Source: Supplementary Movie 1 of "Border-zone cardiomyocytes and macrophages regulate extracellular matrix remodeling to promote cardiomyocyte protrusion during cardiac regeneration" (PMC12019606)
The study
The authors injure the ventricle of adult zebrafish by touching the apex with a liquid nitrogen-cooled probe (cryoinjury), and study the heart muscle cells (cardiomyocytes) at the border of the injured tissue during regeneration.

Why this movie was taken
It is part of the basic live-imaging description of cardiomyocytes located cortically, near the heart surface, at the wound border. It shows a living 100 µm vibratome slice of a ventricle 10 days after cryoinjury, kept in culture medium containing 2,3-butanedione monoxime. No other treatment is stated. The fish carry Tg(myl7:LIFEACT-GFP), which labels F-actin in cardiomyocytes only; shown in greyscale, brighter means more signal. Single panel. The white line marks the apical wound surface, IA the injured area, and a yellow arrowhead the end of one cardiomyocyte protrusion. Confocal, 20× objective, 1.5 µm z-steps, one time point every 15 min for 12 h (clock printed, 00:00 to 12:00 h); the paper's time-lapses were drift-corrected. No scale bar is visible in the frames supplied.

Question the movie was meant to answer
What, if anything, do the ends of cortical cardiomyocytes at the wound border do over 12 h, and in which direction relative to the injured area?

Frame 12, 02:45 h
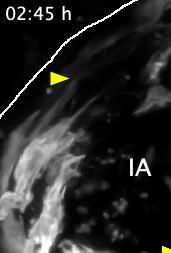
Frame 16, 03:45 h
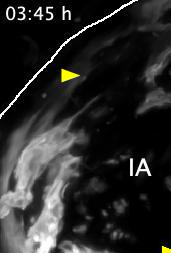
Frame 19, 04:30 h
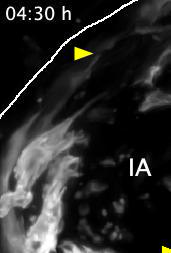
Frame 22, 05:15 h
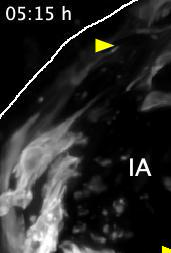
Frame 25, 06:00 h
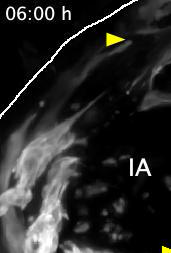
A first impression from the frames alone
The opposing muscle strand recedes just ahead of the advancing tip. Frames: from about 04:15 to 05:45 the near end of the opposite strand becomes visible progressively further back, staying just ahead of the followed tip as it makes its largest steps. The dim bridge therefore thins where and when the tip arrives. Inference: the advance may involve an exchange with opposing muscle, such as contact followed by withdrawal, replacement of a weak bridge, or use of the strand as a track. It may not be simple growth into empty matrix. Contact-dependent repulsion is established in several motile cell types, but this reporter cannot show contact. The strand returning later could mean that it only left the imaged depth.

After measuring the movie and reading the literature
The strand stays; the arrowhead hides it
In one slice of injured zebrafish heart, a faint muscle strand that seemed to retreat before an advancing muscle-cell tip stays in place beside it; the movie's yellow arrowhead was drawn over part of it.

What cannot be tested comes first: there is one event in one slice, as a projection, with no depth data, no junction marker and no cell-specific colour. The narrower question, whether the strand ahead of the tip recedes, can be tested, and it does not.

The impression in movie 1 is understandable. From about 04:15 h the near end of a dim strand seems to lie just beyond the followed tip. A yellow arrowhead follows that tip and is drawn up and to its left, over the strand. It and its rim hide 35% of the strand line at frame 20 and 41-48% in frames 21-25.

The paper supplies its own control. Movie 2 is the same slice at the same times without the arrowhead. There, in frames 18-25, a separate strand peak is present in 40 of 40 frame-position tests in the best-resolved stretch. Contrast there is 42.1 before, 40.9 during, 37.4 just after and 44.0 later; the same measurement gives -4.3 where no strand is visible. The strand's bright bulge does not move away from the tip. Side by side, the strand is lost behind the arrowhead in movie 1 and kept in movie 2. Pasting the arrowhead onto movie 2 moved the apparent near end forward in the four frames where the detector had found a long strand.

Some measurements go the other way. The arrowhead hides nothing in frames 17-18. The near-end detector failed in many frames and gave a displaced end in frames 20 and 21 even without the arrowhead. Contrast near the bulge falls by about a quarter and mostly recovers, and near the far end it falls and stays low after background subtraction, although raw peaks there persist. A small real change in depth or actin is therefore possible; a strand withdrawing in step with the tip is not what movie 2 shows.

The tip's advance itself is real, about 108 movie-2 pixels between frames 17 and 25. Contact-triggered withdrawal and bridge replacement have no event left to explain. Guidance along the strand is untested; both structures may simply follow the curved surface (inference).

The source paper reports protrusions extending and retracting and does not mention opposing muscle in the passages read. Its Fig. 2C, with the arrowhead on the other side, shows a line beside the process, and Supplementary Fig. 2C shows the same slice. Contact inhibition is known in neural crest (abstracts) but is not needed here. Verdict: mainly an annotation artefact, about 85% likely.

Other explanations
1. Contact followed by withdrawal (about 3%). For: timing in movie 1, local dimming. Against: no gap and no backward bulge movement in movie 2.
2. Slight focus, depth or brightness change, or rising background, contributing to the impression (about 10% as the main cause). For: dip at s=70 and lower contrast at s=104. Against as main cause: strand peaks remain throughout. No z data.
3. Replacement of a weak bridge by the tip (about 2%). Against: two separate parallel lines in frames 23-33.
4. Strand used as a track: cannot tell. For: tip runs parallel to it. Against: both may follow the curved surface; contact unresolved. Not an alternative cause of the recession.
5. The upper line behind the tip partly belongs to the followed cell (possible at s=20-40, where it joins the cell shoulder from about frame 30). Limits identity; less so at s=50-90, where the line was present before the tip arrived.

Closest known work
PMC12019606 (source, opened in passages), the nearest: same slice; extension and retraction of cortical protrusions. Nothing is left as new once the recession is removed.
PMC8489017 (opened in passages): adult zebrafish slice live imaging; about proliferation; dividing cardiomyocytes stay in close contact with neighbours; no protrusion collision found in passages read.
PMC5988567 and PMC4552721 (search abstracts only): contact inhibition of locomotion in neural crest through N-cadherin; same idea as the proposed reading, different cells, not seen here.
PMC7274905: tried, not in the open collection.

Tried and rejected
Drift: at most 0.1 px, rejected. Global dimming: the wound-edge region stays near 20-21 grey in frames 18-44, rejected. Fixed-window contrast at s=100-110: unsafe because the strand bends out of the window; a curved window did not remove the fall at s=104, so that end is left unresolved. Values at s=20-40 after frame 24 may include the followed cell. Automatic near-end detection: failed in many frames, so its correlations (for example movie 1 against pasted, 0.98 on 6 frames) are not used as proof. Least-cost path along the strand: grey 55-67 in frames 16-34, no fall, but it can skirt gaps.

